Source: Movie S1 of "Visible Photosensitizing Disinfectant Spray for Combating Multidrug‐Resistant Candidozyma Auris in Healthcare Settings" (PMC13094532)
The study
The authors made TB, a photosensitizer that generates reactive oxygen species under visible light and carries a positive charge and a boronic acid group meant to bind polysaccharides. They test it as a disinfectant spray against the fungal pathogen Candidozyma auris (strain CCTCC PY 2019061) and its biofilms.

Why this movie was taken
It is one of four conditions (PBS or TB, each in the dark or under white light) used to follow cell movement on a surface. This is the PBS, dark condition: no TB and no light. Log-phase cells in Spider medium, in an FBS-precoated confocal dish, were kept in the dark for 20 min, mixed, and filmed at once for 5 min by time-lapse on a confocal microscope. No fluorescent marker is described; cells appear in grey. The coloured outlines appear to be the overlay of the NIS-Elements tracking plug-in, which follows individual cells; the colours do not report a molecule. Single panel. Frame interval not given, no clock printed. Scale bar 10 µm.

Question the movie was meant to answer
How much, and in what way, do individual C. auris cells move on the dish surface in this condition?

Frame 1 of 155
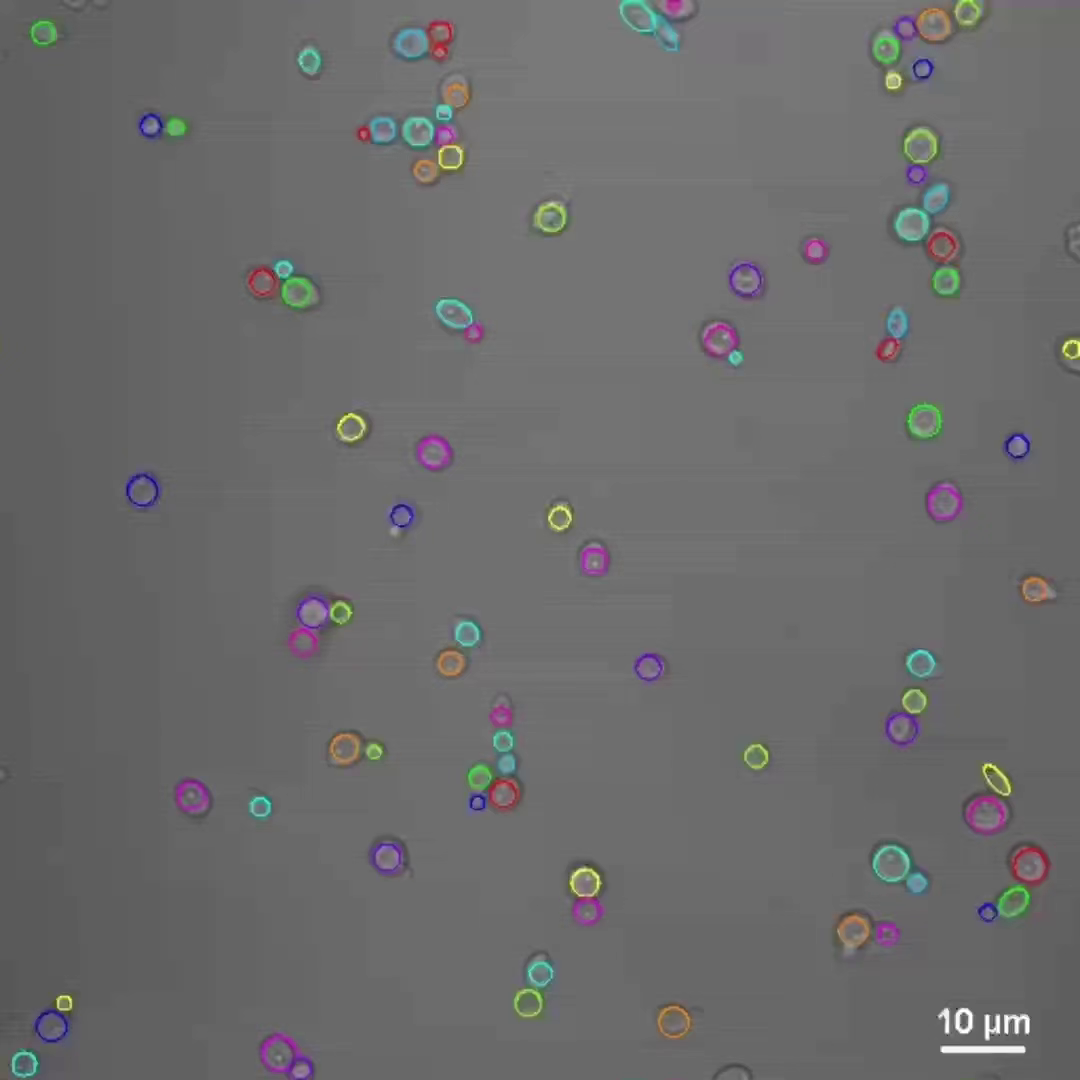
These are yeast cells of *Candidozyma auris*, a walled fungus that has no flagella and cannot crawl. Each cell is enclosed by a rigid wall of chitin and glucan with mannoproteins outermost, and it multiplies by budding. Any displacement over five minutes should therefore come mainly from Brownian jostling, settling or flow after mixing, resisted by adhesion. In other work, C. auris surface adhesins such as Scf1 and Als-family proteins mediate attachment; here the serum proteins coating the dish probably give the wall something to bind. With neither TB nor light, this condition sets the baseline: how far untreated cells wander, and whether they are held or loose.

The population looks like a growing yeast culture. Cells are round to oval, mostly about 2–5 µm across, and many carry a smaller attached body that fits a bud, as expected in log phase. Others sit in pairs, short chains or small groups, which could be daughters that have not separated or cells that stuck together. I see no hyphae, although Spider medium promotes filamentation in C. albicans. The tracker often outlines mother and apparent bud separately, so two tracks may report one physical unit. A single frame cannot show which cells are anchored.

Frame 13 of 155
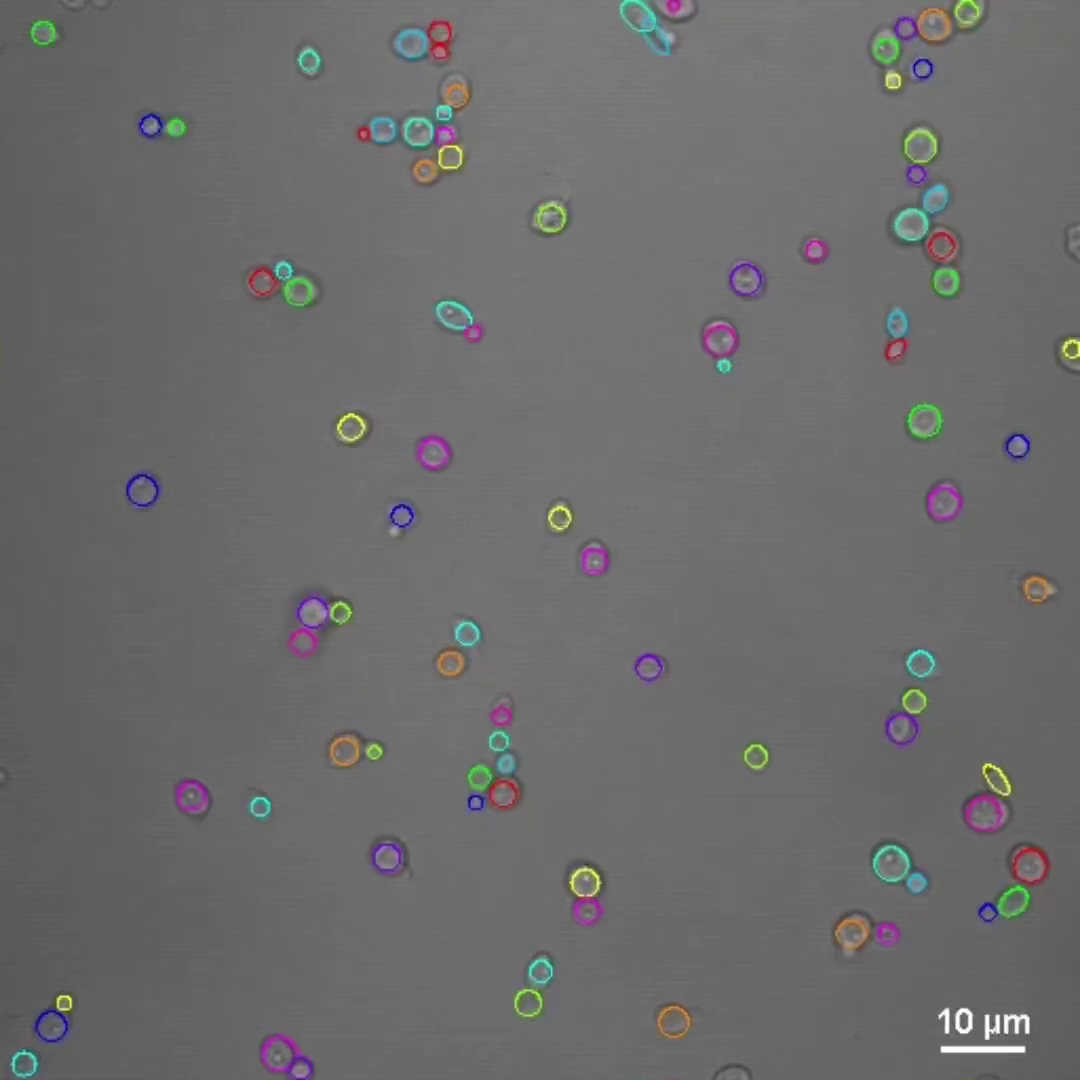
Most *C. auris* cells are already held on the serum-coated dish. Singles and most mother–bud pairs keep their positions, and no shared drift appears, so flow from mixing has little effect here. If the frames span the five minutes evenly, about 23 s have passed. A free cell this size near a surface should diffuse a micrometre or more in that time, so the stillness points to adhesion, not merely settling. The picture refreshes only about every fourth frame (roughly 8 s), so fast jostling is seen as jumps.

A few cells show incomplete anchorage. One large mother stays in place while her small bud swings about 50° around her between frames 3 and 5, then partly returns; she is probably pivoting on a small contact patch, though a loosely stuck neighbour rolling over her wall would look similar. In the three-body cluster at left, the largest cell swings one way and back by about 15–20° (1.5 µm) around a neighbour that stays put. The smaller cell of the elongated pair at the field's edge also swings back and forth by more than 1 µm. Back-and-forth motion without net travel fits tethered Brownian movement.

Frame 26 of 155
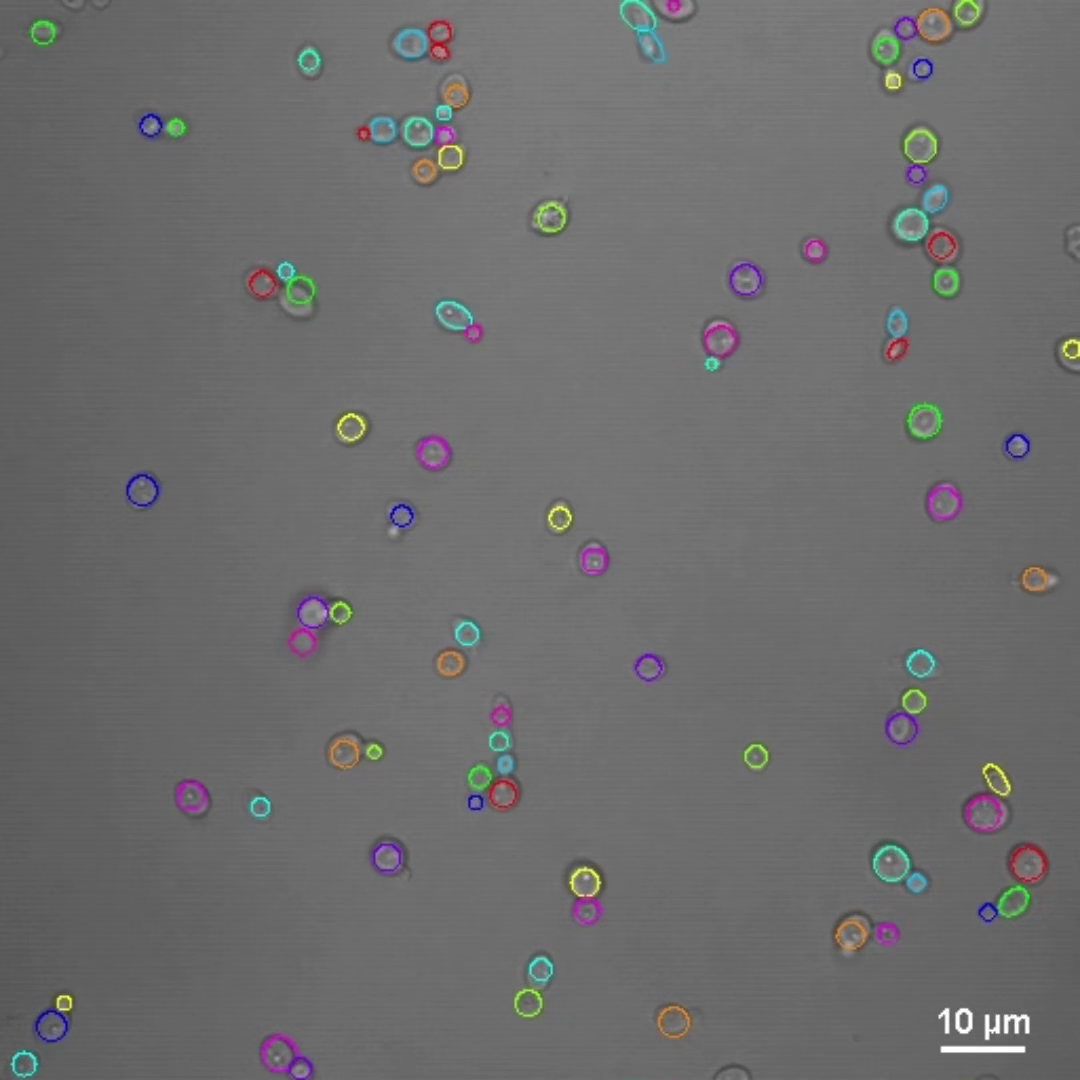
Most *C. auris* cells stay anchored through this interval (about 25 s if the frames span the five minutes evenly), while a few loosely held bodies continue to rock. A large mother near the right-hand clusters keeps her position as her small bud turns gradually around her by roughly 25°. Because the two stay in contact, the whole unit is probably pivoting on a small patch of adhesion.

A budded cell near the edge of the field is looser. Its bud tips one way and then back, and its body then shifts by about 1 µm. That is small enough for thermal motion on a flexible or limited attachment, and neighbouring cells do not follow, which argues against flow.

In the three-body cluster at left, the largest cell swings about 20° (1.6 µm) around its pinned neighbour, mostly after frame 20. Its tracked outline stays behind, so the cell bulges out beneath it; the track misses most of this move. The smaller cell of the elongated pair at the field's edge likewise swings by up to 1.7 µm between successive pictures.

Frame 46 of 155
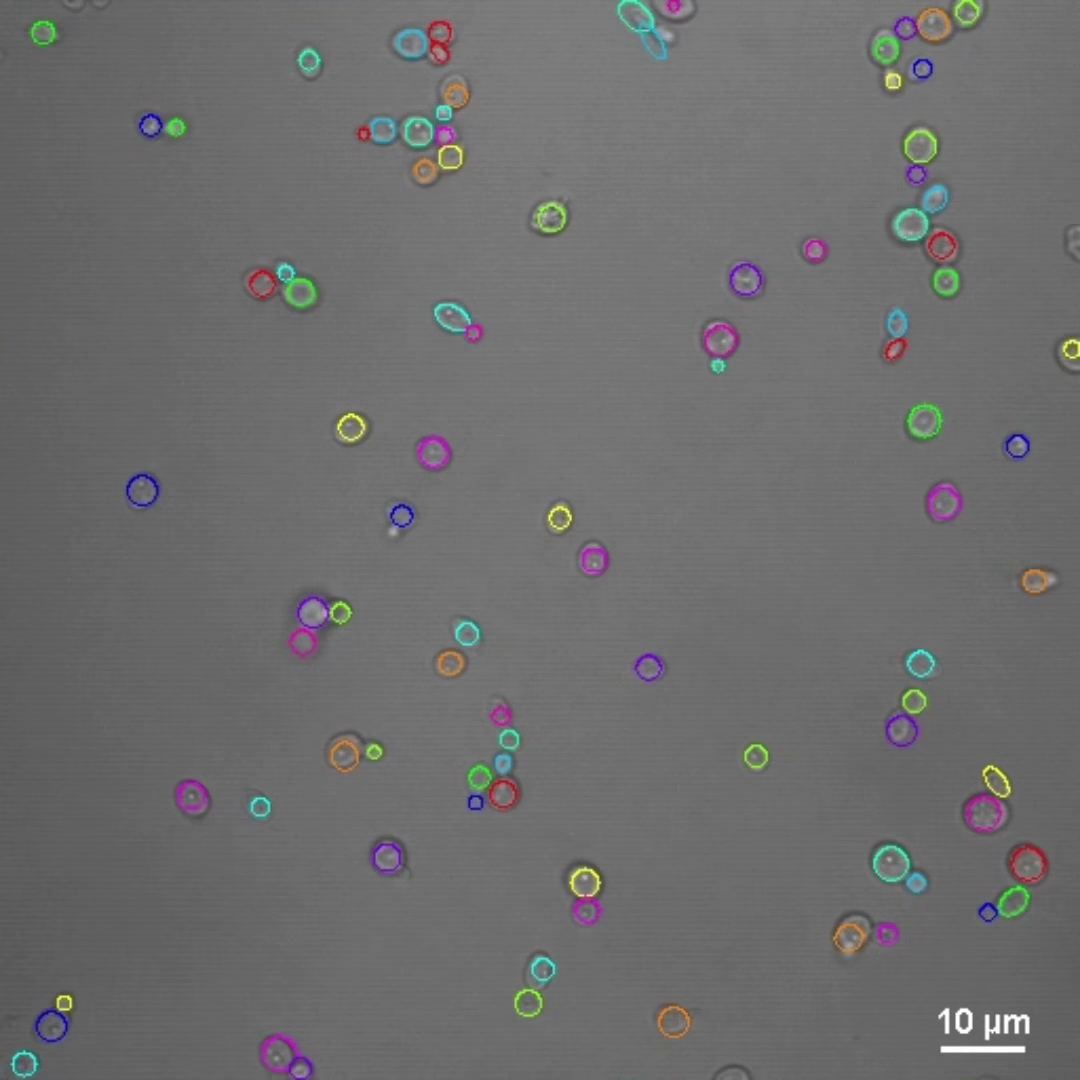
Most *C. auris* cells remain pinned for a further 39 s or so (if the frames span the five minutes evenly), with motion confined to weakly anchored members of pairs and clusters. In the small chain near the lower centre, one middle cell slides sideways by about 1.2 µm, in steps after frame 33, while its neighbours barely move. It probably has little hold on the dish and is shifting against cells that are anchored; flow should have disturbed the others too.

The large mother by the right-hand clusters holds her place as her bud turns back by about 15–20° near frame 30 and then stays almost still. At the field's edge, the smaller cell of the elongated pair makes a large, fast swing of about 2.3 µm near frame 43, out of its tracked outline, while its partner holds.

In the three-body cluster at left, the largest cell rocks around its pinned neighbour: back by about 15°, out again by about 10°, then back once more. Its outline follows only the return positions, so the track understates this motion. Repeated reversal in place fits thermal rocking on a flexible attachment.

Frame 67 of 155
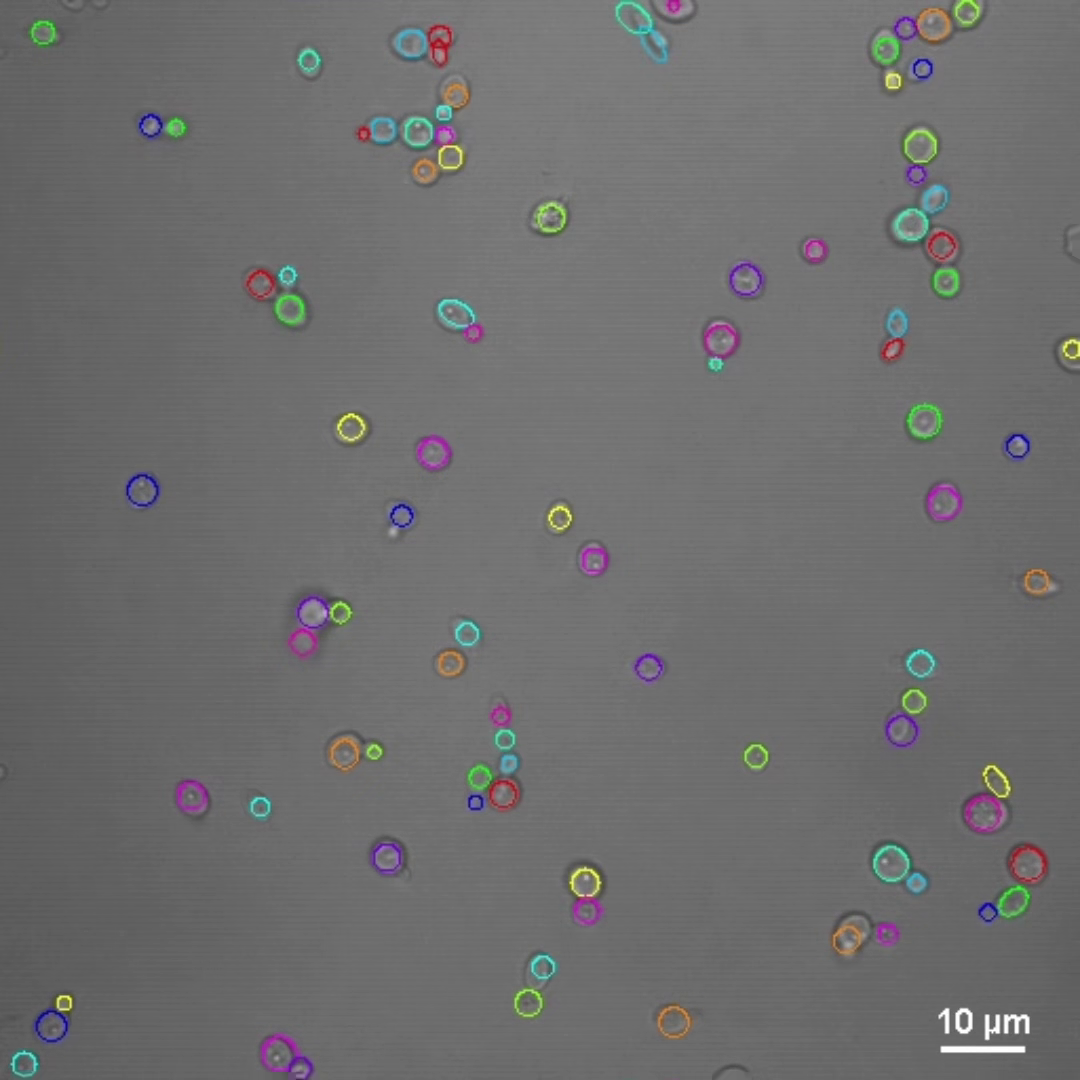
*C. auris* cells stay mostly pinned, but the large cell of the three-body cluster at left now swings further than before. It travels about 2.4 µm around its similar-sized neighbour, roughly 30° at constant spacing. The movement is one-way until about frame 60, then it stops. A gap of about 1 µm opens between it and the small body beside it, which shifts little, so those two were probably touching rather than joined as mother and bud. The moving cell may be rolling along its neighbour's wall, or the two may be pivoting as a joined pair. Thermal motion could supply this displacement, and the halt may mark a new hold on the dish, though that is a guess.

Smaller motions fit uneven anchorage. An elongated budded cell rocks about 10° while its bud stays put, suggesting the bud carries the firmer contact. At the field's edge, the smaller cell of the elongated pair swings back by about 2.4 µm near frame 47. In the lower chain, two middle cells shift oppositely by about 0.5–0.9 µm, so that loose link had not settled permanently; opposite movements also argue against flow.

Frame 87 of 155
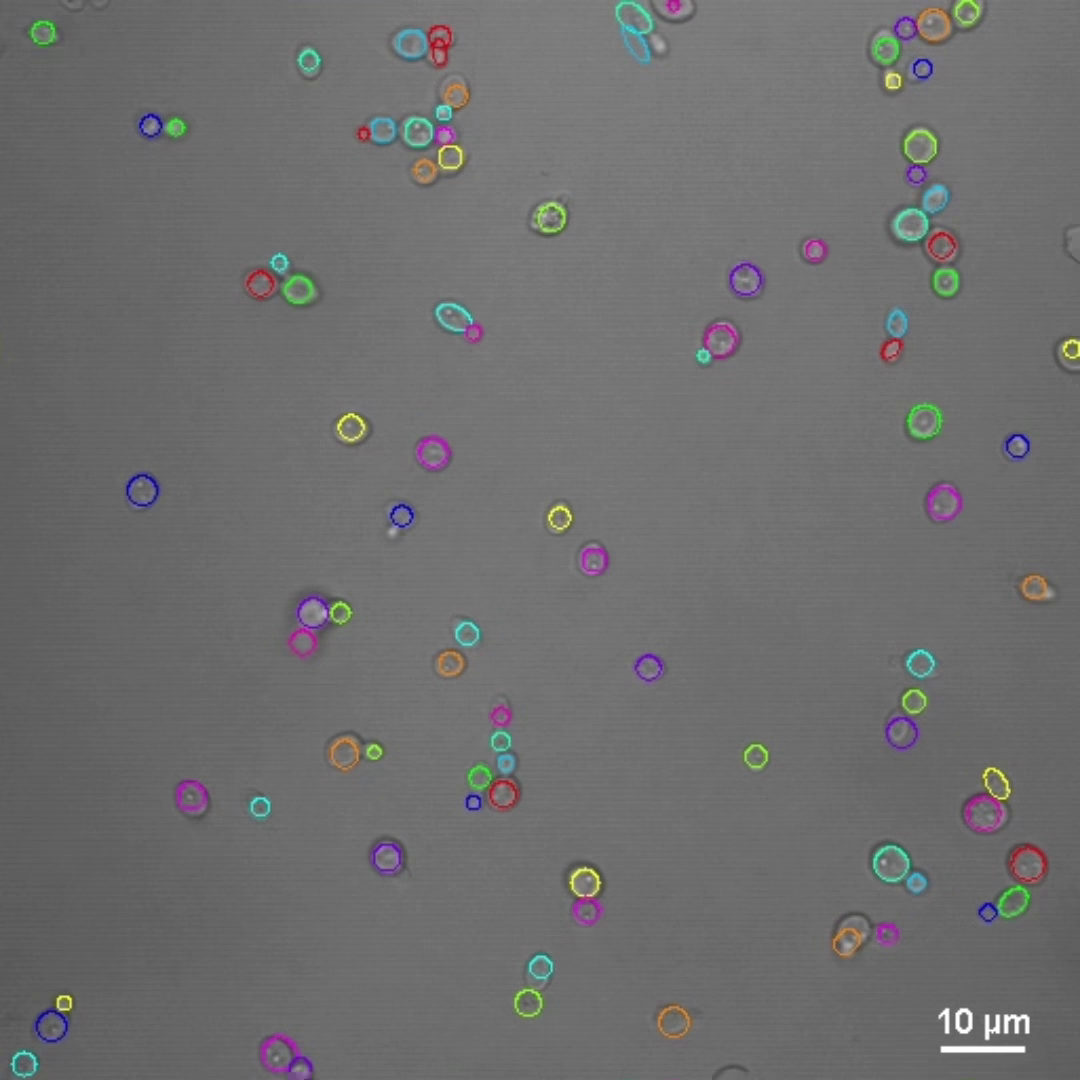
The three-body *C. auris* cluster at left shows that its loose members had not found a lasting hold. The large mobile cell swings back about 30° (2.5 µm) around its stationary neighbour, reversing its earlier move. It first creeps toward the small body; then, between frames 74 and 77, both swing the same way around that neighbour. By the end the small body has also turned about 30°. This weakens my guess that the halt marked a new attachment, and revives the possibility of a connected unit on one anchor, though pushing by the large cell could also move the small body.

The large mother by the right-hand clusters stays pinned while her bud turns nearly 40° further, in steps, as expected for pivoting with intermittent sticking. A budded cell at the far edge shifts about 1.5 µm in a different direction by frame 80 and then comes roughly halfway back, arguing against flow. Most other cells remain anchored.

In the elongated pair at the field's edge, the smaller cell swings about 2 µm near frame 81 and stays there, beside its partner. Its outline does not follow, so the track misses a real swing.

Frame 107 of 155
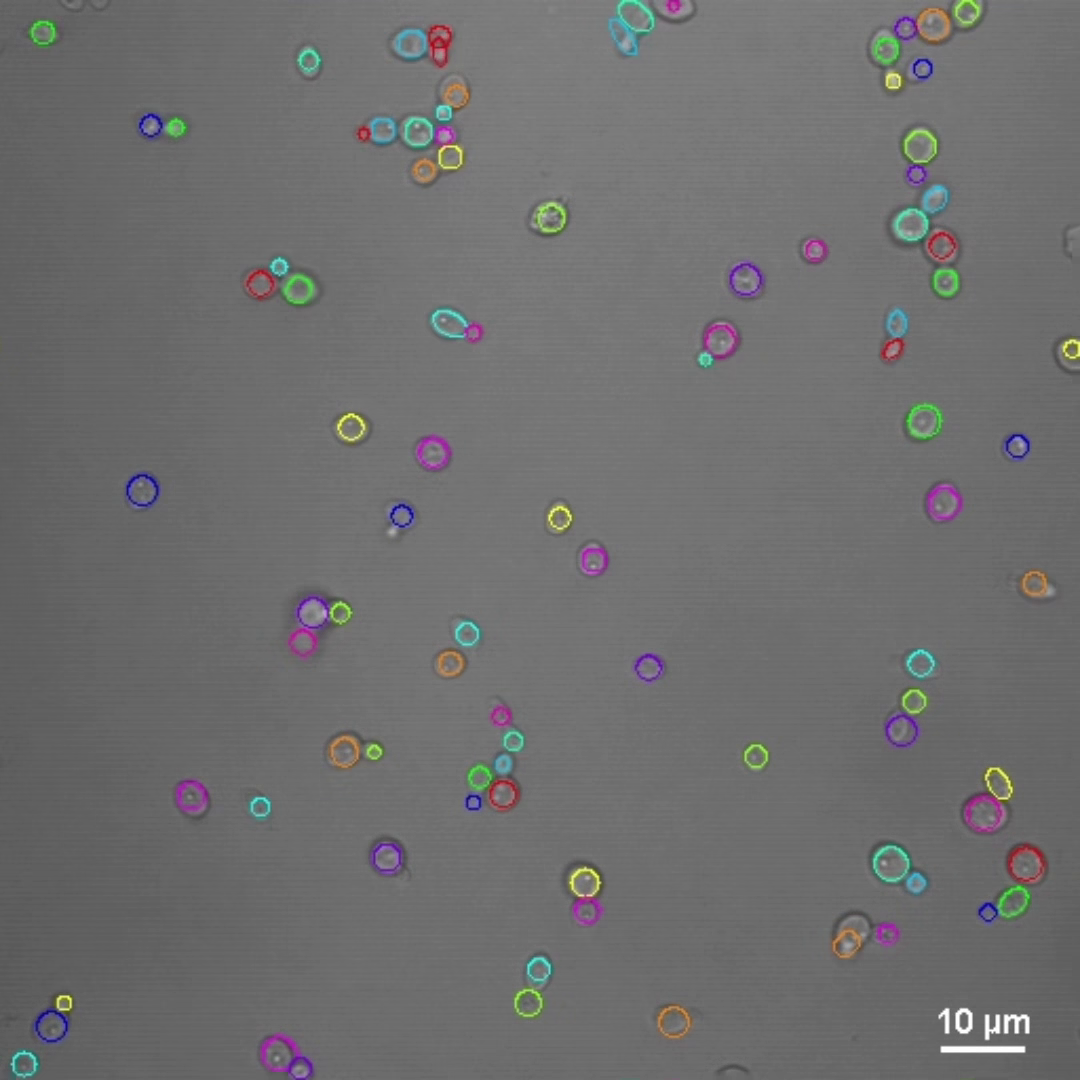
The loose members of the three-body *C. auris* cluster at left are hopping between the same two positions. The large cell swings about 30° (2.4 µm) around its pinned neighbour between frames 90 and 94, rests there, then drops back after frame 104. The small body turns less, and more gradually, but follows the return. Pushing alone would not pull it back, so a flexible or sticky wall contact probably couples them; differing angles argue against one rigid unit.

The largest excursion is at the field's edge. In the elongated pair, the smaller cell swings nearly 5 µm around the end of its partner between frames 93 and 106, from one side to the other, while the partner shifts little. It probably hangs from a flexible junction with no grip of its own on the dish.

In the lower chain, one middle cell slips steadily sideways by about 1.4 µm, while its neighbours shift little. The elongated budded cell swings about 25° around its fixed bud, then partly returns, strengthening the view that the bud holds the dish. Most other cells stay anchored, with no shared flow.

